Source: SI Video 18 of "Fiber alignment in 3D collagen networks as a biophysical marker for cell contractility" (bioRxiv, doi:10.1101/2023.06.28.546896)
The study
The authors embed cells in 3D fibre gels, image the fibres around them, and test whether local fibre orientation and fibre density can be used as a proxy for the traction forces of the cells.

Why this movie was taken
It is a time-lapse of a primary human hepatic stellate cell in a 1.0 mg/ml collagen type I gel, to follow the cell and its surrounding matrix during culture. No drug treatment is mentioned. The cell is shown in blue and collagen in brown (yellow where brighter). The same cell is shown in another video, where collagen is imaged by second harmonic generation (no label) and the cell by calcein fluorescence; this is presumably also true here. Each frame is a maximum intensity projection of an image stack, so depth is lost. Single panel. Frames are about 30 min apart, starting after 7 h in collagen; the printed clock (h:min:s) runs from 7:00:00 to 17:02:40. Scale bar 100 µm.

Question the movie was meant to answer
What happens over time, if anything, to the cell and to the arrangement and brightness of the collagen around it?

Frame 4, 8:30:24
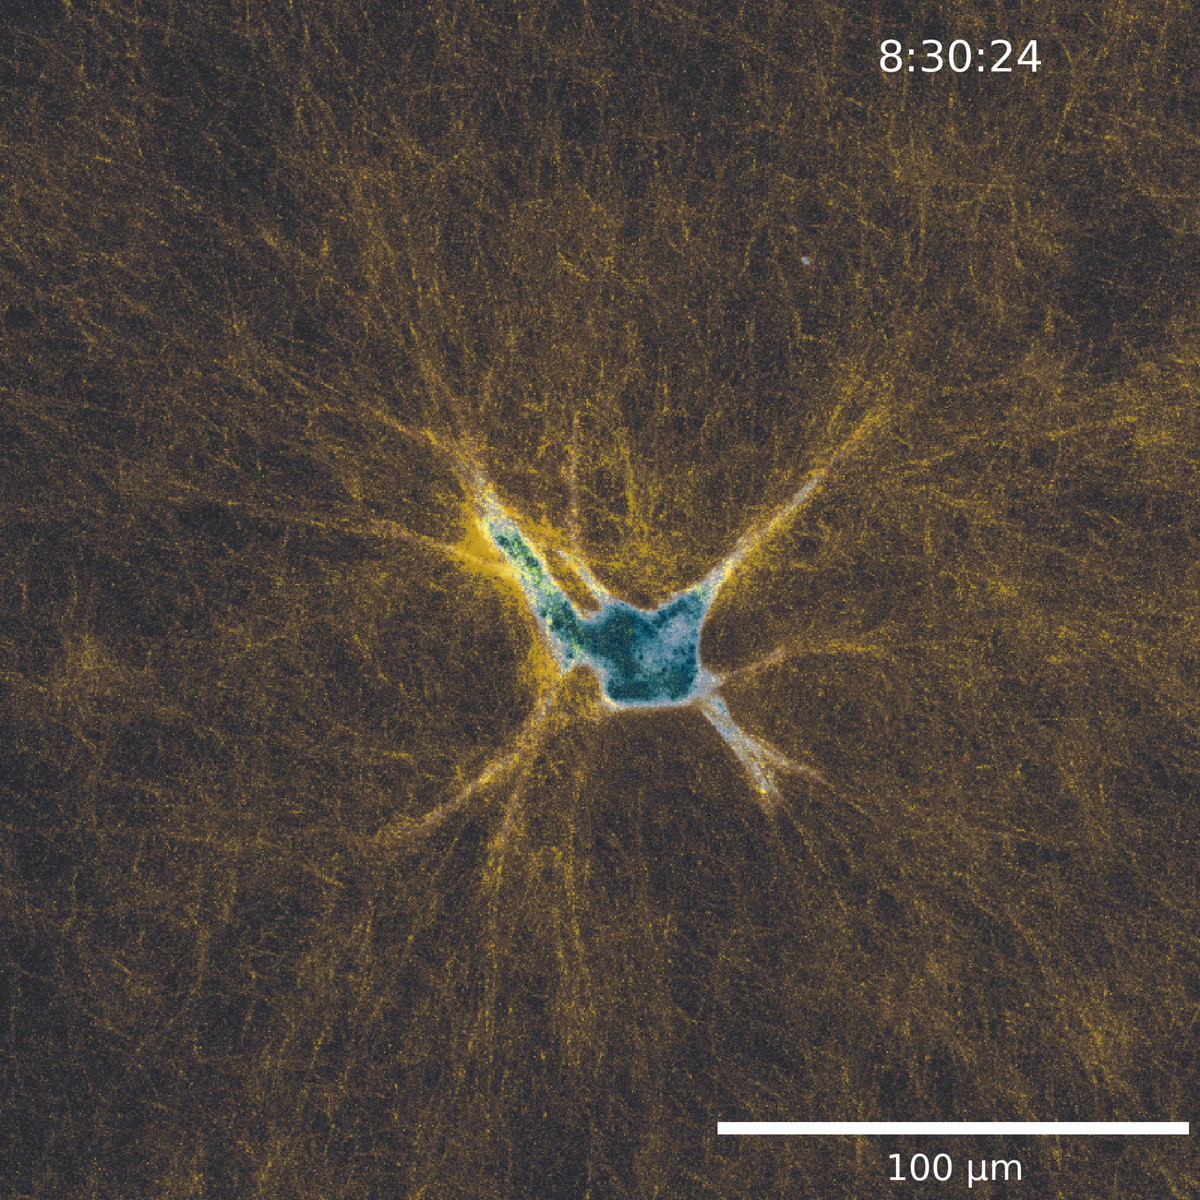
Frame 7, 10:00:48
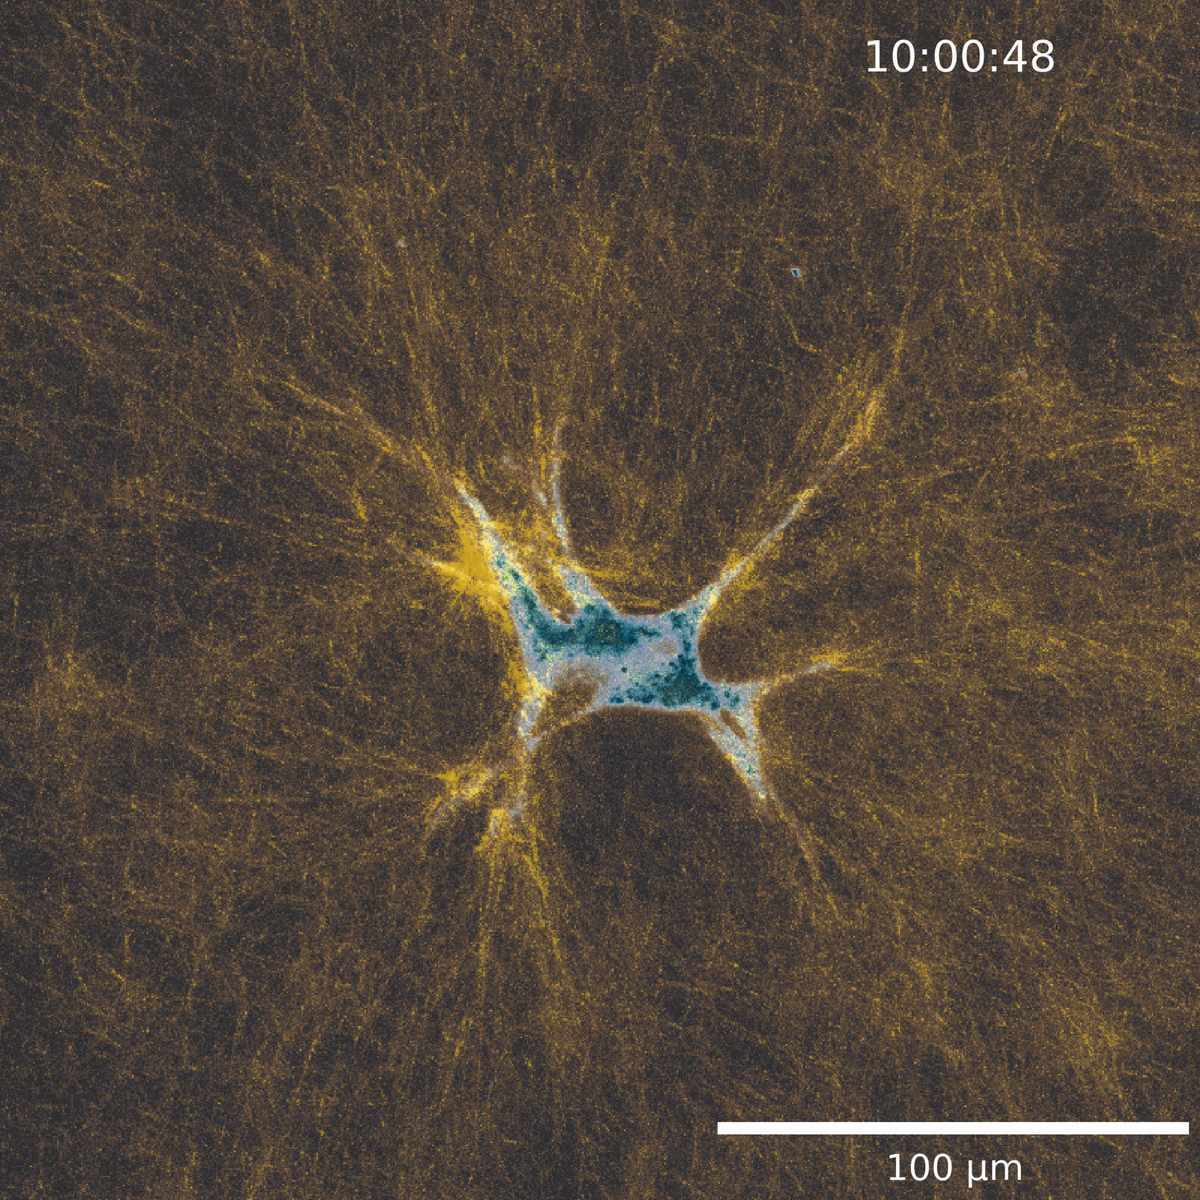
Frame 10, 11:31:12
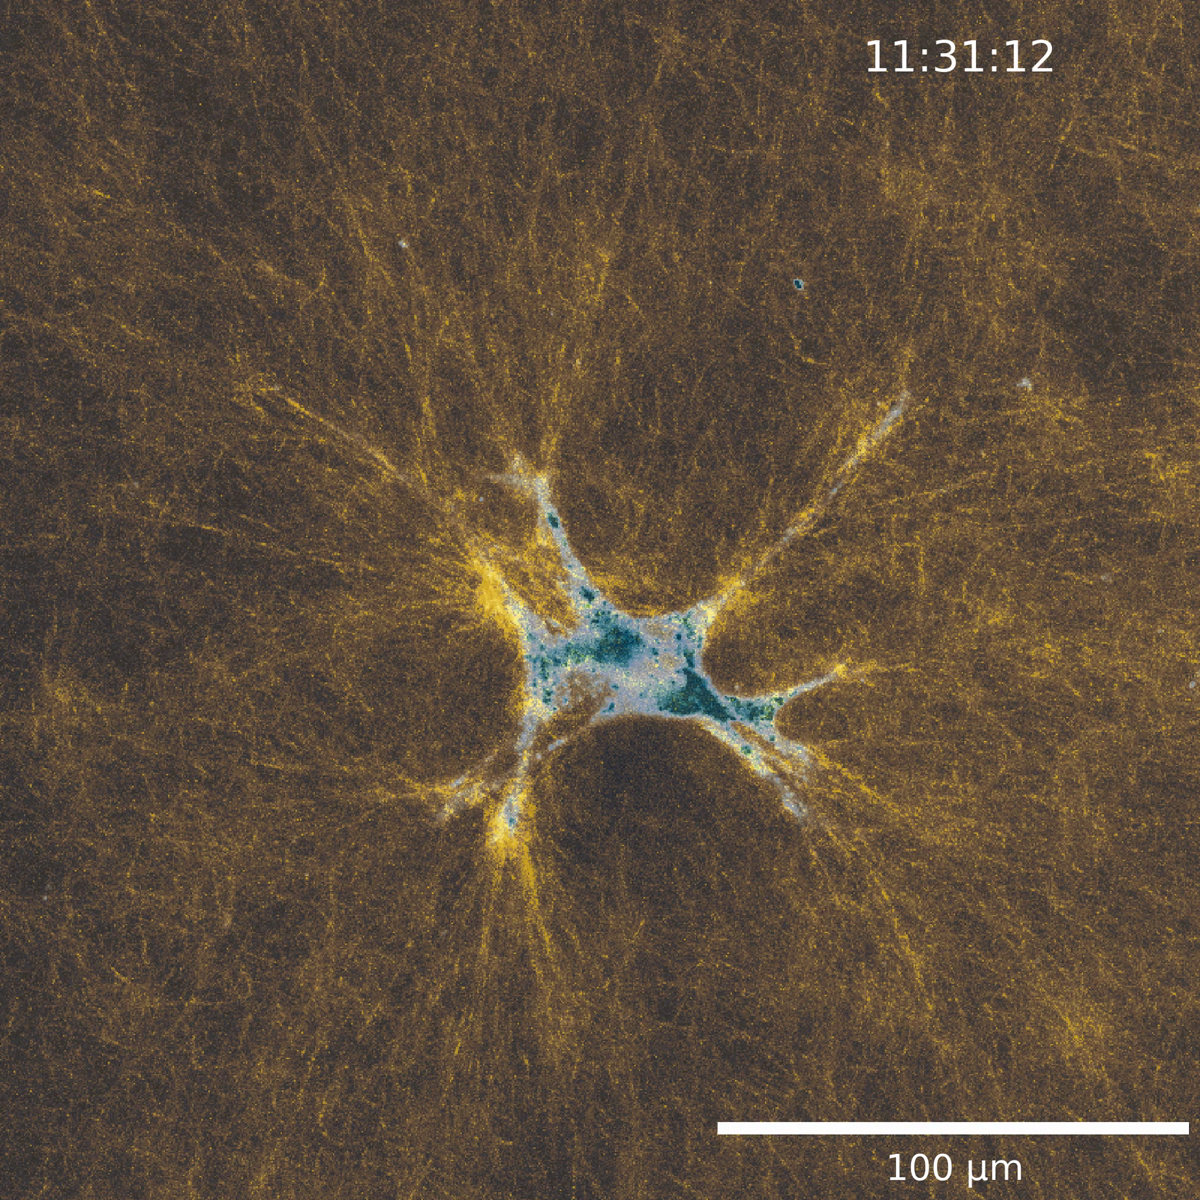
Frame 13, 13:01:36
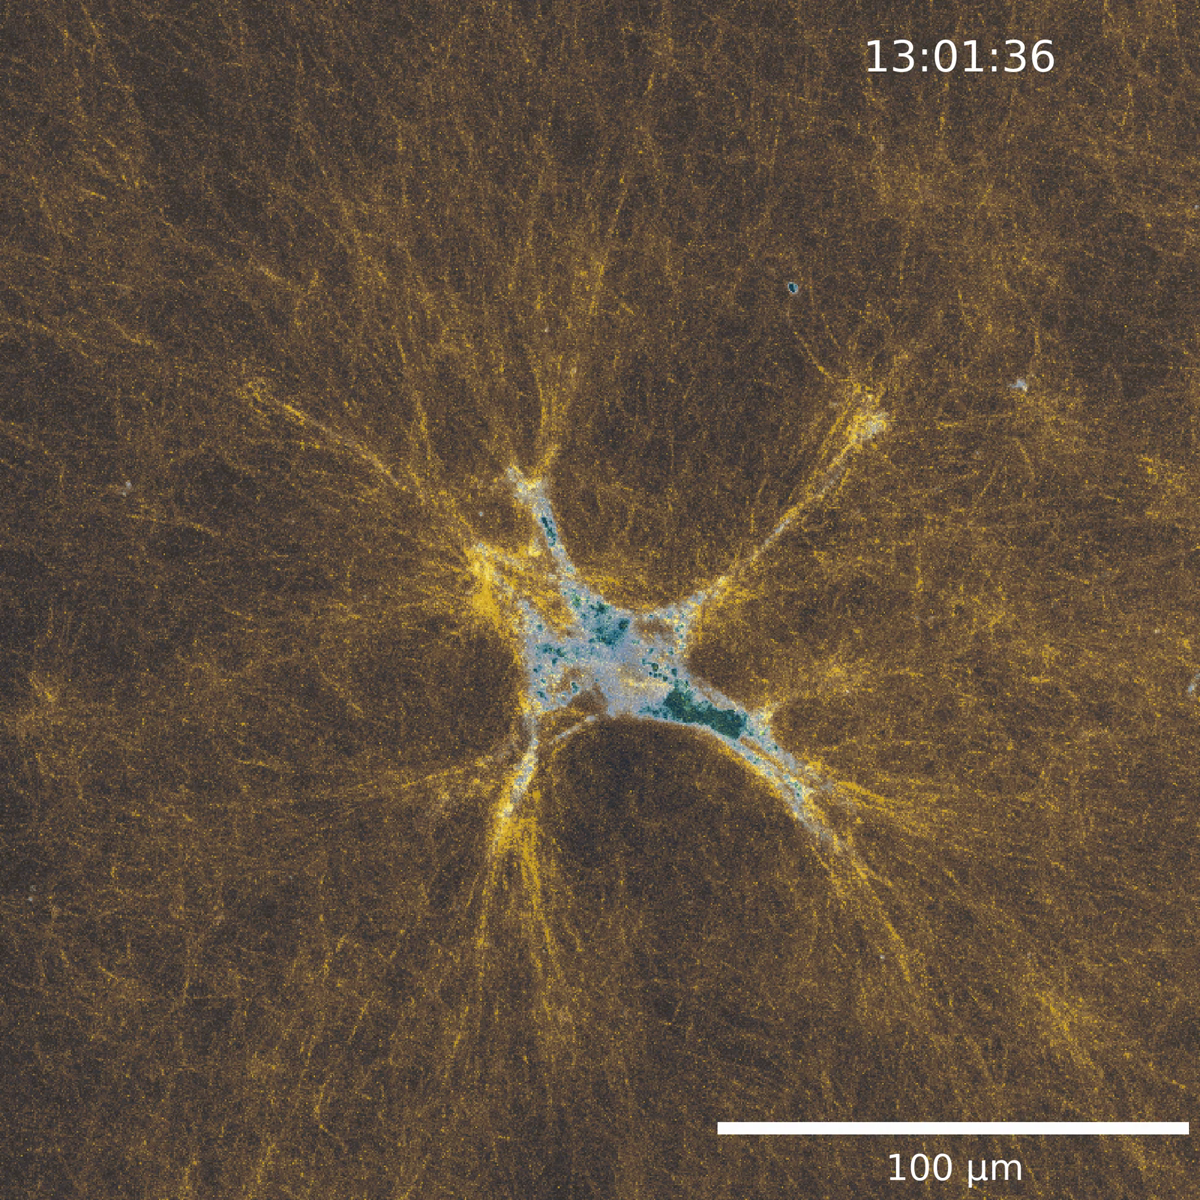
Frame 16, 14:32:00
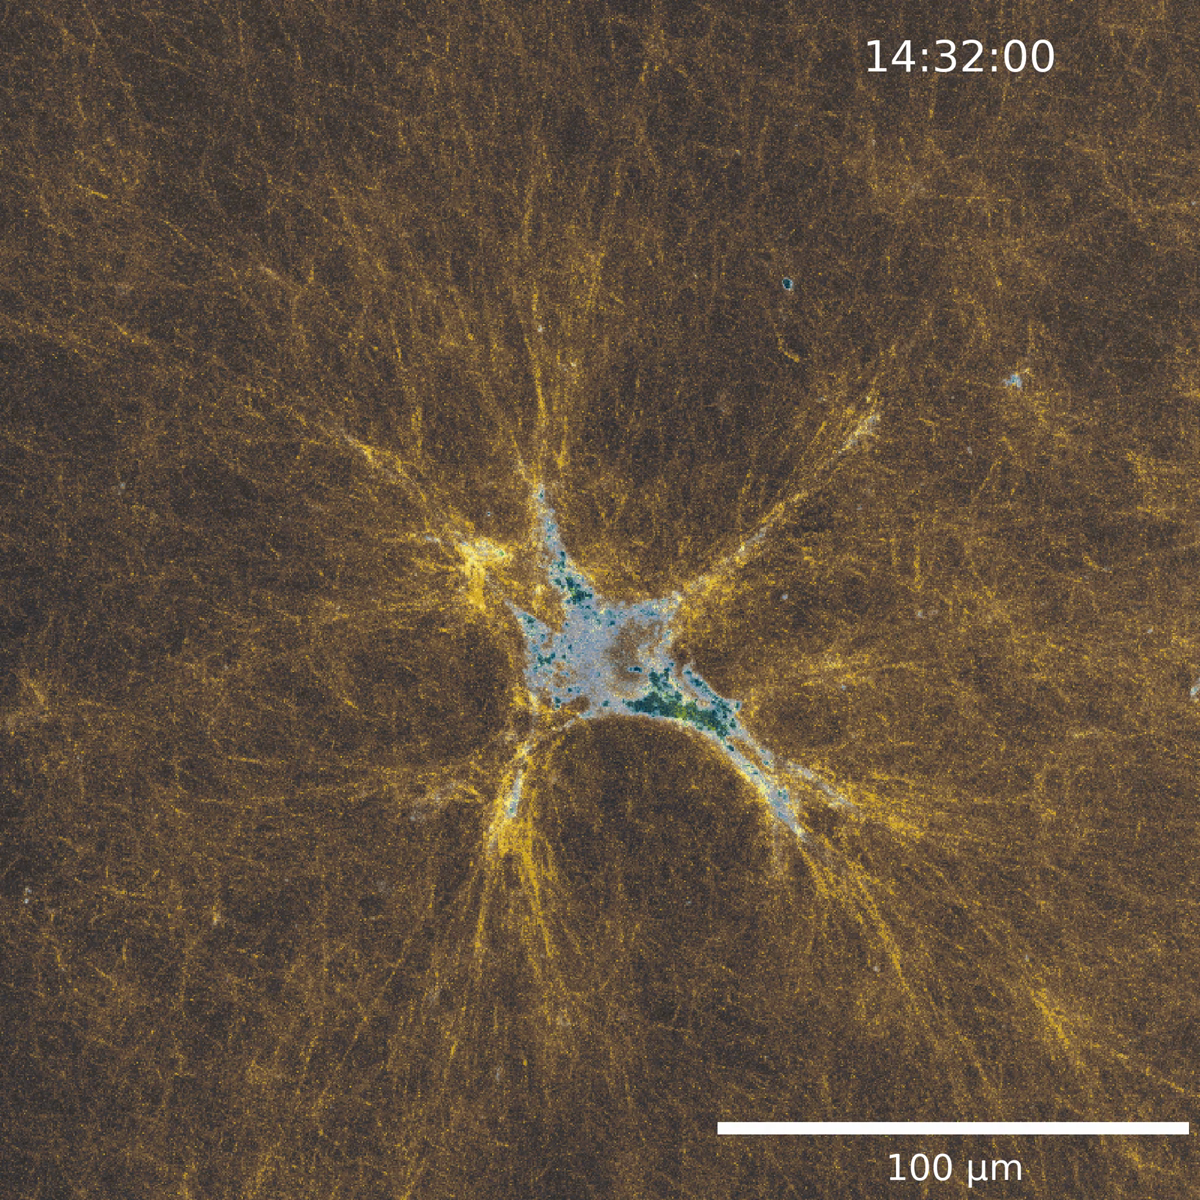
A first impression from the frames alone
Two collagen tracks in the same gel meet opposite fates: one stays compacted, the other disperses soon after release. Frames show the upper-left patch becoming dense by 8:30. It stays the most compact collagen through arm withdrawal, loosening a little and condensing again. The right-hand bundle was occupied by a thin process from 7:00 to about 12:31, yet it spreads into a diffuse haze once the process is a stub at 13:01. Fibrous gels are known to deform both elastically and plastically. The inference is that time under a cell process alone does not set permanence. Peak strain, local density, fibre crossing or continued holding by a hidden tether may decide. If so, fibre order would report past traction at some sites and current traction at others, which matters for its use as a force proxy.

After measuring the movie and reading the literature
Two collagen tracks, but no clear release
In this one liver cell the two collagen tracks do end with different densities, but a thin line of cell dye remains on the one said to have been released and both thinned over hours, so the movie does not show one staying and one dispersing after release.

A stellate cell pulling on collagen leaves elastic deformation that springs back on release and plastic deformation that stays. The first reader saw one site of each kind in this cell. That needs both sites to be released, and the movie has no drug, cut or membrane label to show release. By the dye, 0 of 2 sites is cleanly released.

The density difference is real. The upper-left patch doubles its collagen excess by frame 5, loses two thirds by frame 16, partly recovers, and ends well above the right-hand bundle. It keeps 42% of its peak excess at frame 20, the bundle 21%. By the brightest one percent of pixels, however, the two fall alike, by 15% and 17%.

The timing fails. The bundle lost most of its excess between frames 2 and 10, with a process plainly inside it. At frame 13, the claimed dispersal, its excess rose from 44 to 66, its width hardly changed, and a collagen knot sat at its tip.

The release also fails as described. Dye-coloured signal covers at least 88% of the path through frame 17, then becomes patchy. Five of five cell-free paths lack it in the late frames, although these controls are dimmer than the bundle. The authors' rendering of the same cell also draws cell pieces there at 13:31 and later. At the upper-left patch, dye-positive pixels persist too, but part of that area is the cell arm itself.

Some measurements go the other way. Dye in the middle of the right-hand process drops several-fold. At frames 16-18 the bundle is faintest and widest, and gel beyond its tip slackens by about 1 um before tightening again. Gel north, northwest and south slackens similarly, so this looks cell-wide, yet a temporary partial release cannot be excluded. Gel west of the upper-left patch moves outward, which does not fit steady pull there. Far-field collagen colour also doubles, so some loss of contrast everywhere is background or display.

The principle is already in print. The source paper finds about 30% relaxation after cytochalasin D over 46 cells and lists plasticity among the causes of the remainder. PMC5635002, which I opened, shows permanence rising with holding time.

What is seen: different final density, early loss at the bundle, persistent dye. What is untested: whether the strand carries force, and any cause of permanence. I claim this for one cell only. SI Video 13 and some figures stayed unopened because the call budget was spent. Laser cutting of the strand under a membrane label, with local displacement tracking, would decide it.

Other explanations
(1) Site-dependent plasticity, the reader's reading, about 10%. For: UL retains twice the share of peak excess (42% v 21%); collagen plasticity is known. Against: no clean release at either site; most RB loss precedes 13:01; peak levels fall equally (15% v 17%).
(2) Partial release of RB around fr 15-18, followed by renewed pull, about 10%. For: dip in excess, wider profile, about 1 um slack, patchier dye. Against: similar slack elsewhere around the cell; dye still present; contrast recovers by fr 19.
(3) Display or background drift as the main cause, about 10%. Far-field colour rises from 14.5 to 33 units by fr 12 and so lowers contrast at both sites. It cannot alone explain the fr 13 rise in RB.
(4) Movement in depth, or proteolysis: neither can be tested in a projection without drugs. They may contribute.

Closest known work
PMC5635002 (opened, passages read) is nearest: collagen bundles between breast cancer cell pairs partly persist after cytochalasin D; the permanent fraction rises with maturation time to nearly one (more than 80 pairs), and a stretching device gives near-full recovery after brief load but lasting bundles after longer load. Same: elastic and permanent parts of collagen remodelling. Different: true unloading, many pairs, other cell type. It supports holding time as a determinant, the factor the reader played down. Not opened, abstract openings only: PMC6472805, PMC11244807, PMC3382645. What is left as new here: nothing established.

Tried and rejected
First line-profile script failed, replaced by a blue-against-red fit and cell-free control paths. Ratio to background alone rejected, since background doubles. Undrifted corner shifts rejected for drift-corrected tracking. My earlier statement that the southern patch exceeds UL was withdrawn: its window is larger and peak levels are equal. A check returned no movie. Orientation coherence not measured; Video 19 not quantified; no calls remain.

